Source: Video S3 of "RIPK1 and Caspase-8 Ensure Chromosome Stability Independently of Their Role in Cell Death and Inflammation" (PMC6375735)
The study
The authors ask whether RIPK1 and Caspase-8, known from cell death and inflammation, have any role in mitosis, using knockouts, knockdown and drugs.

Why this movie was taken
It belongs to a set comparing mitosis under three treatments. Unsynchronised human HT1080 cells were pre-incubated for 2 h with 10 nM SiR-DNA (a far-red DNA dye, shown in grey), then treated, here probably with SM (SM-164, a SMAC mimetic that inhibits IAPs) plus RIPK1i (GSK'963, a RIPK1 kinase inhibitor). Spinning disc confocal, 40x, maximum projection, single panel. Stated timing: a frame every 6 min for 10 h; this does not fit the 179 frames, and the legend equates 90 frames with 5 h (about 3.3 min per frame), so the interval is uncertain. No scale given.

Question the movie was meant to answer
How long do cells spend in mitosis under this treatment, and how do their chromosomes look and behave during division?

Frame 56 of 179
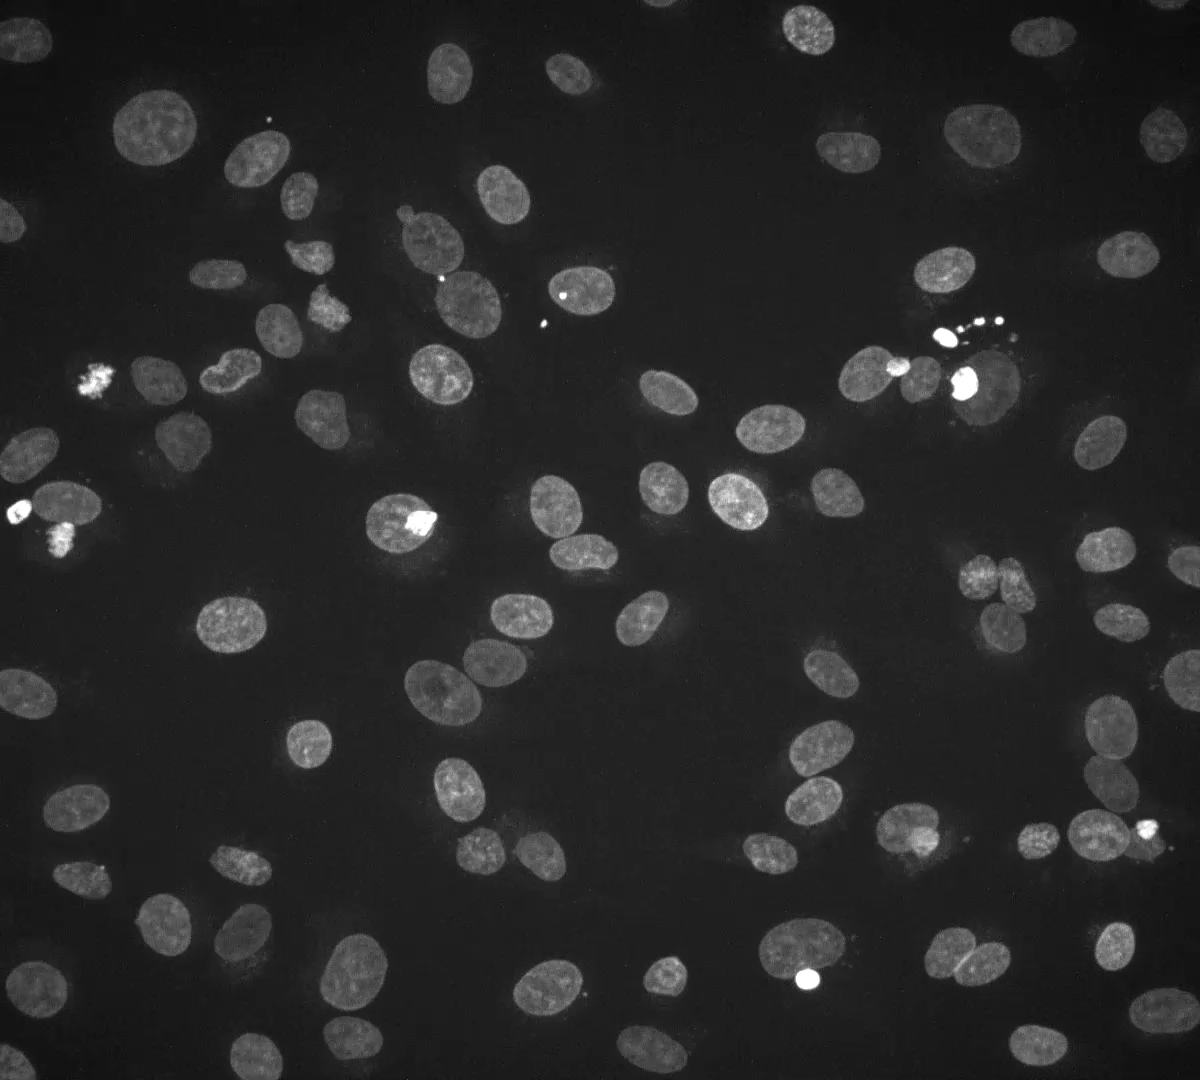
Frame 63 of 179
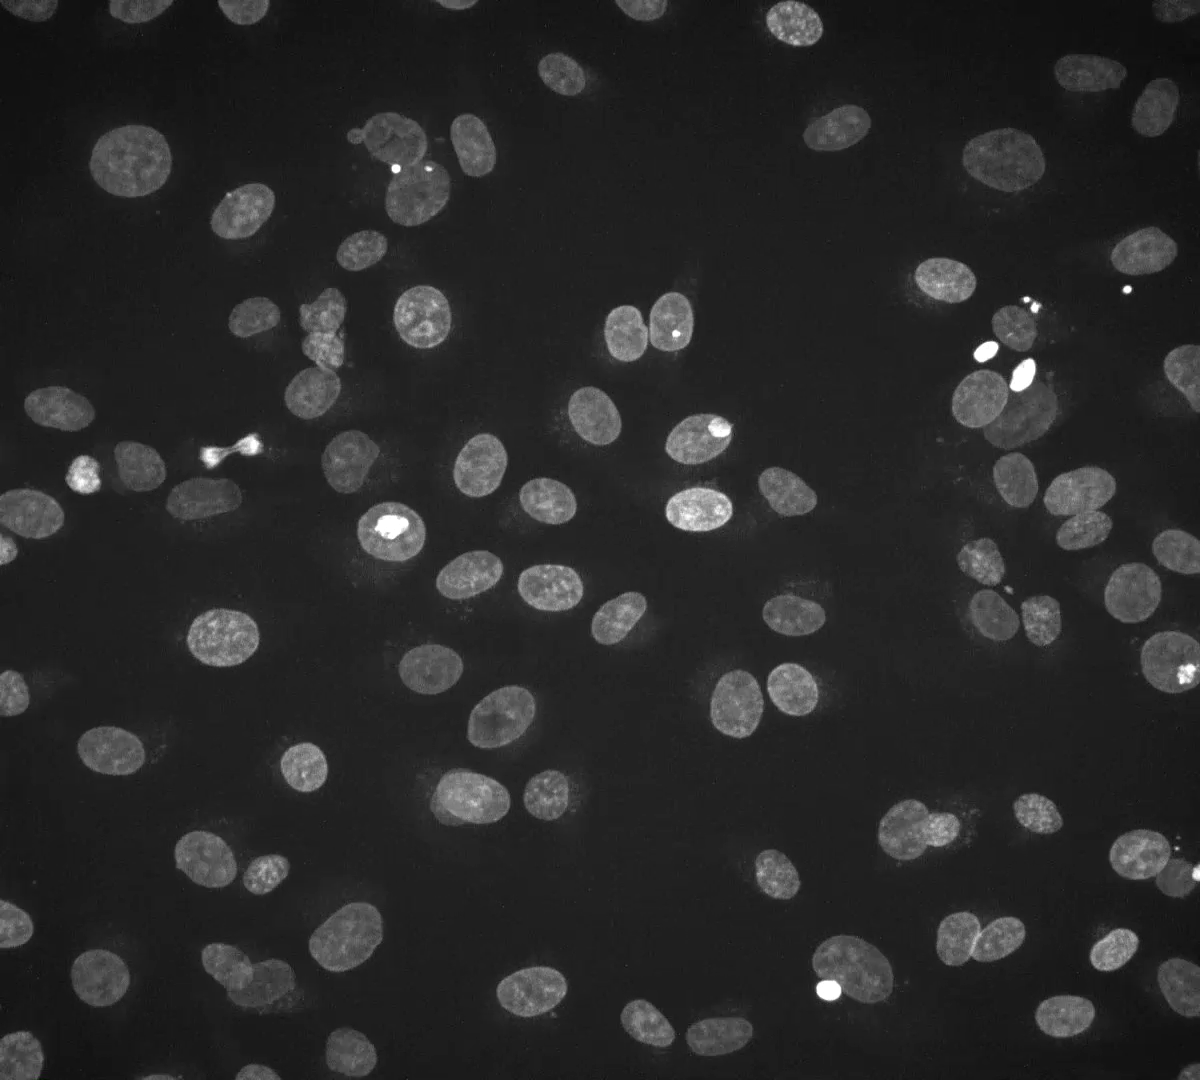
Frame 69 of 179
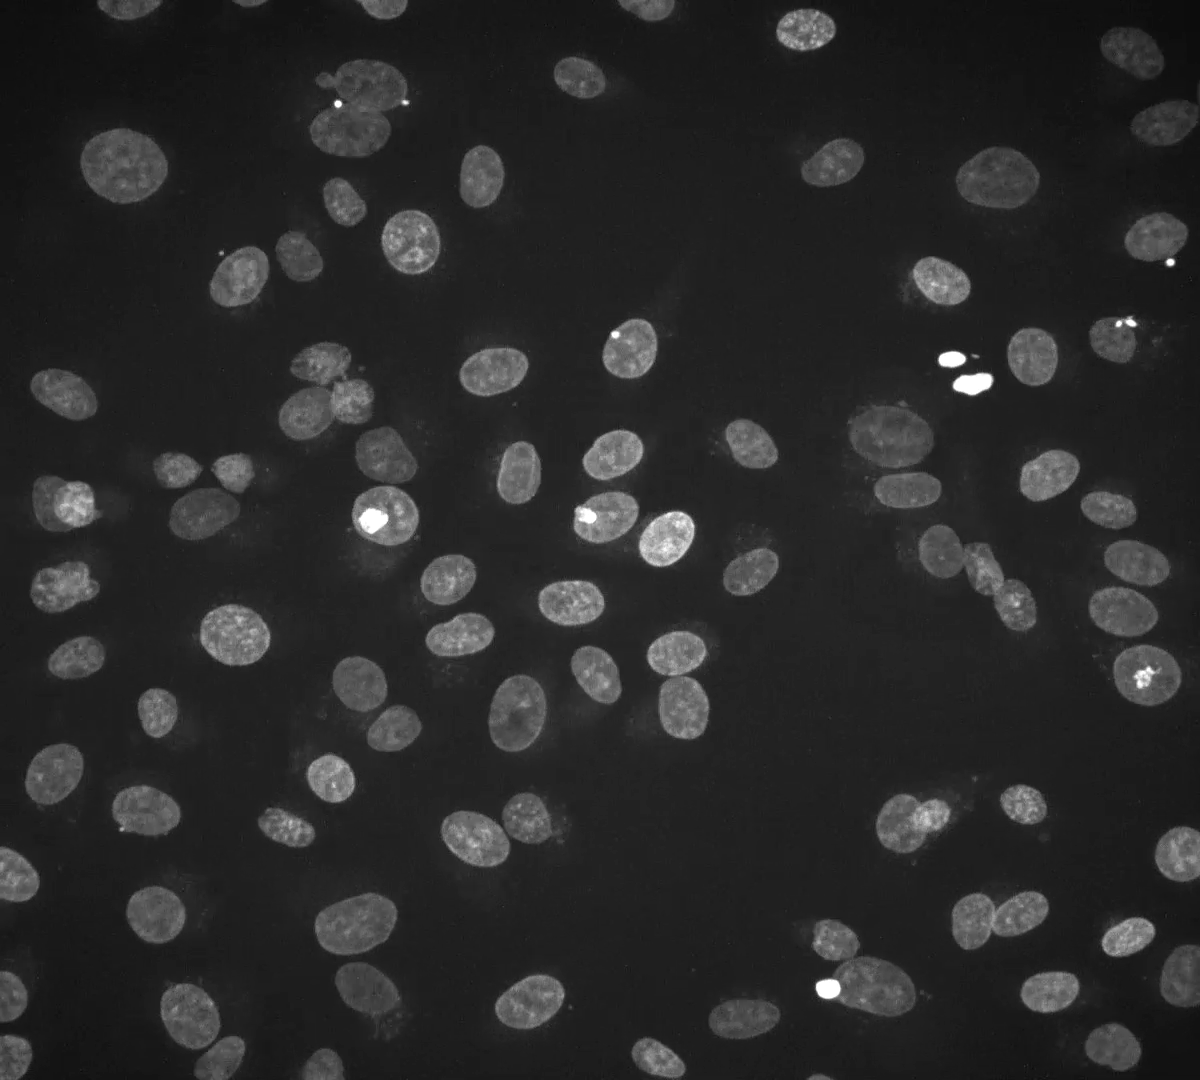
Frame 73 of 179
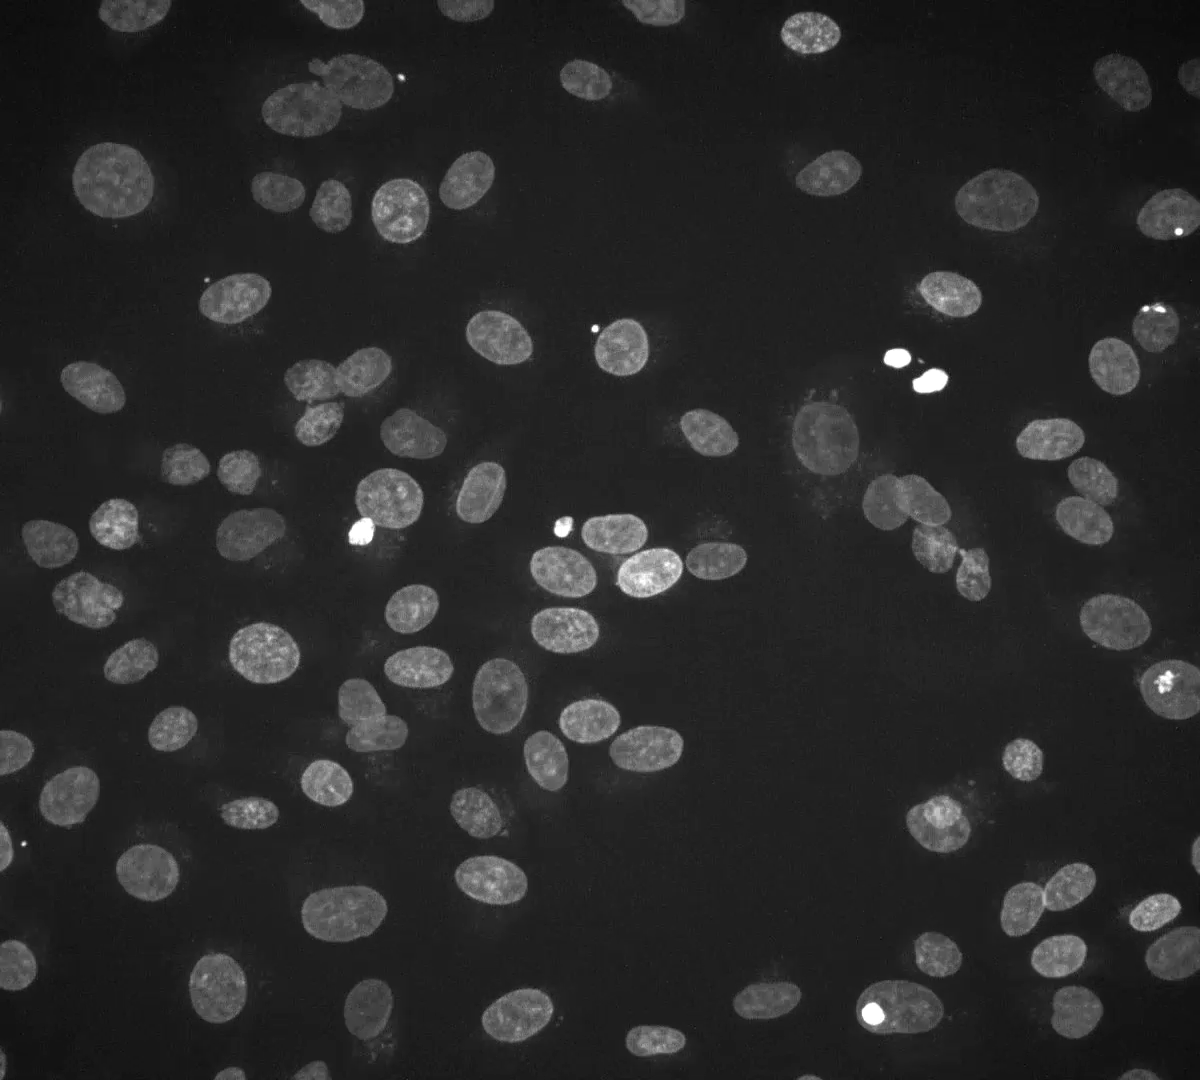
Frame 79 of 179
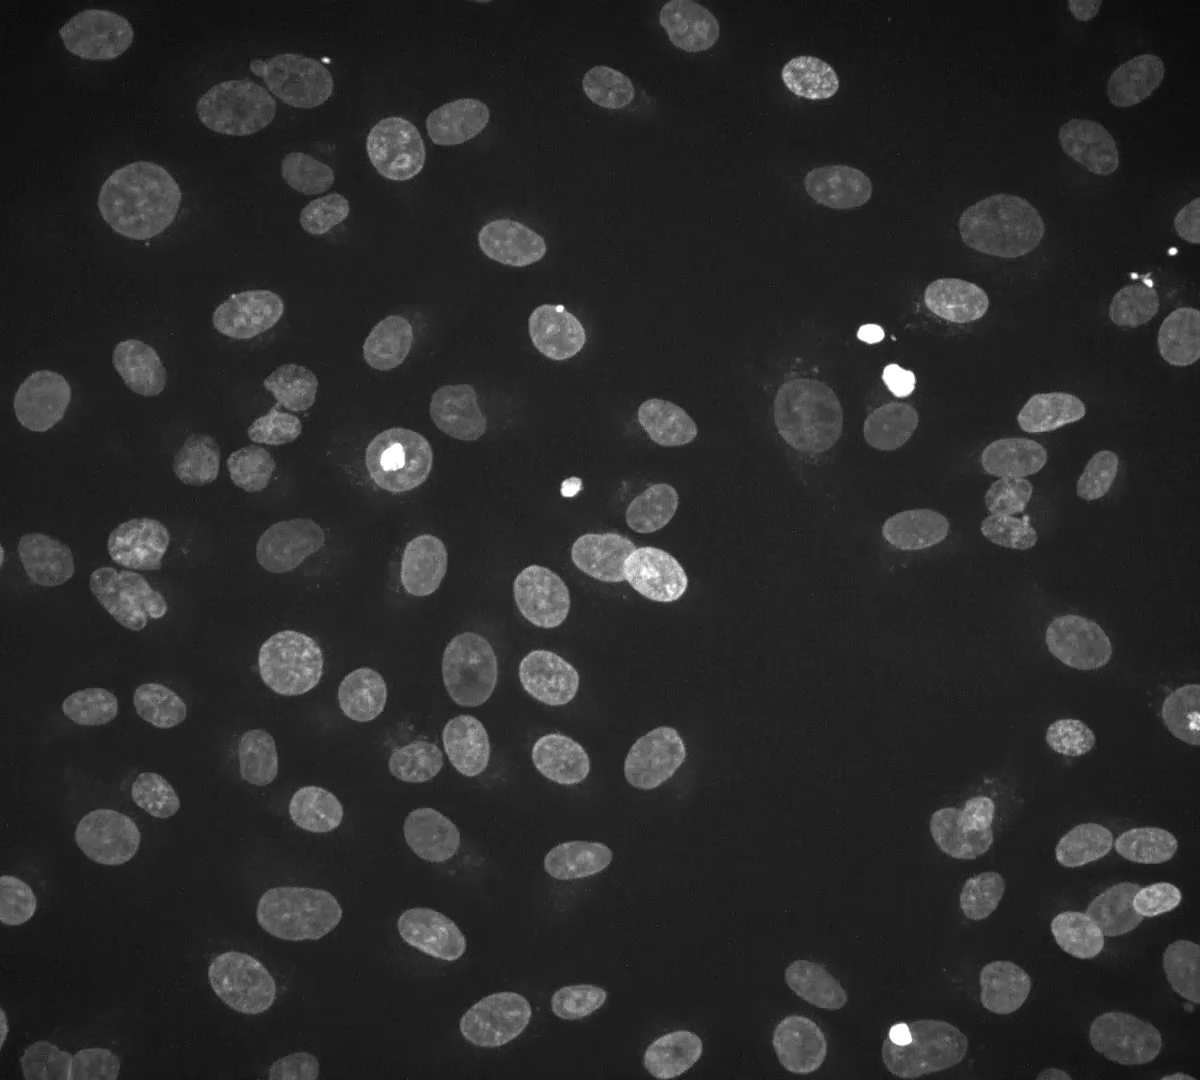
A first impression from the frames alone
Anaphase starts, then the two chromosome sets spring back into one nucleus. At 96 the notes record two masses joined by many parallel strands; by 97 they are one compact body, and from about 101 a single squarish, clefted nucleus that stays single to 136 and beyond. The edge cell does much the same at 57-59. Anaphase onset implies the checkpoint was satisfied, so this is not an arrest. Collapse within about one frame suggests chromatin under tension that recoils when spindle pull fades (inference). Many strands fit whole-genome sister entanglement better than one fused chromosome. A duration-only mitotic assay would score these cells as normal. SiR-DNA plus light is reported to cause such bridges (PMC10509460), so a treatment effect is not established.

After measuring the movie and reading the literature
Some late divisions collapse into one nucleus
In two cells seen clearly, and probably two more, chromosomes that had begun to pull apart while still tied together fell back within about one or two frames into one nucleus holding all the DNA; tied divisions appear only from the middle of these films, with more than one treatment, so the drugs are not needed, and dye plus light is the likeliest but untested cause.

A cell that has begun anaphase does not normally go back. The first reader saw cells that seemed to. That holds for two cells seen clearly and two likely ones, out of 14 tied anaphases in three films; the other ten were not seen to merge.

The clearest cell, in the main film, leaves an ordinary metaphase, stretches at frame 96 into two dense ends joined by parallel strands, is one compact body by 97-98 and one clefted nucleus from 101. Its length goes from about 40 to 61 to 36 pixels while its DNA signal stays whole. The second, in mmc3, stretches at 116-117 and is one body from 118 to 129, again with whole DNA. The main-film cells at 57 and 117 look alike but leave the frame at the key moment.

None of 13 anaphases before frame 45 was tied; 14 of 18 later ones were. The trend is firm in the main film, fair in mmc3 and not significant in mmc2 alone (3 of 5 against 0 of 4). The cutoff was chosen after looking and scoring was unblinded, but a cutoff-free permutation agrees. Tied anaphases occur in presumed DMSO, so the drugs are not required for them. No visible reversal was found in that film, so a drug influence on reversal is unlikely but not excluded.

SiR-DNA under 640 nm light is reported to tie sister chromatids together without changing mitotic duration, and both were used here. That remains the likeliest cause. My one internal test of it did not support it: among four late-dividing cells that had recently entered the field, two divided cleanly and two failed. Ageing of the dish or dye build-up, which rises about twofold, cannot be separated from light. An unlit or H2B-labelled control is needed. That the strands are entangled sister DNA, and that the collapse is recoil under tension, is untested.

The source paper reports unchanged duration and drug-dependent defects. Its Figure 5C has an SM cell whose separated masses come together again, without comment. Whether many tied divisions fall inside its 5-hour window depends on the true frame interval. The nearest work I opened, PMC10509460, stops at bridges and obstructed cytokinesis. What is left as new is a rarer, more severe end of that known kind; the main value is caution for long SiR-DNA films.

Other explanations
1. Ageing of the dish or dye build-up without a decisive role for light: about 22%. For: median nuclear signal doubles (26 to about 50) in the first 80 main frames; two late entrants failed. Against: two late entrants were clean; in PMC10509460 dye without 640 nm light gave no severe bridges.
2. Drug effect: about 10%. For: the main film has 7/7 late joined anaphases against 7/11 in the other two, and 3 of the 4 clear or likely collapses; none was found in presumed DMSO. Against: early divisions in the main film are clean (0/4 joined), and joined anaphases occur in mmc2 and mmc3. Numbers are too small to compare films.
3. Rotating plate or overlapping daughters: under 3% for main A and about 5% for mmc3 f116 (stretch, then one body with whole DNA); 15-20% for main B and C, which leave the frame.
4. Cytokinesis failure with two nuclei side by side: not A, one body at 97-98; possible for B and C.
5. Mitotic exit without anaphase: fits main D and the mmc2 f144-156 cell, not A or mmc3 f116.
6. One fused chromosome: unlikely, strands span the whole width in A, but resolution is limited.

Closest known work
Nearest: PMC10509460 (opened, most of the text; its videos not seen). Same: SiR-DNA plus 640 nm light, bulk bridges joining all chromatids, obstructed cytokinesis, normal mitotic duration. Differs: RPE-1, DLD-1, HeLa, U2OS; 20-500 nM; 1-5 min intervals; no return to one nucleus in what I read. Left as new: collapse of a started anaphase into one nucleus with whole DNA (2 clear, 2 likely), at 10 nM in HT1080.
PMC5962532 (opened, passages): SiR-Hoechst causes DNA damage response and G2 arrest; less laser power did not prevent it. No segregation reversal in the passages.
PMC4686863 (opened, passages): PICH-null cells with a topoisomerase II inhibitor show bulky bridges, aborted cytokinesis and polyploidy. Same: failed sister separation doubles DNA. Differs: genetic/chemical cause, binucleate outcome.
PMC7231051 (opened, passages): topoisomerase II inhibition gives bridges and lagging chromosomes; no collapse in the passages.
PMC10620154 (abstract only): light causes mitotic defects and delay.
PMC2938479 (abstract only): stretch and recoil in yeast that completes separation, the opposite outcome.

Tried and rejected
Cuts or repeated frames: none. Fixed-threshold segmentation merged frames 97 and 100 of cell A, and 117 and 129 of the mmc3 cell, with neighbours; not used. First backward tracking returned no output; the faster version worked but hops for main tracks 33, 40 and 58 and mmc3 103; main 58 was checked by eye and was in field by about f79. The idea that field exposure predicts outcome was tested and not supported: 2 clean, 2 failed among late entrants; my earlier statement that this favoured light is withdrawn. mmc3 f118 first looked like a new object; the close-up shows the collapsed f116-117 cell. The automatic length score disagrees with the eye at mmc3 f47 and f89 and in two early merged windows.

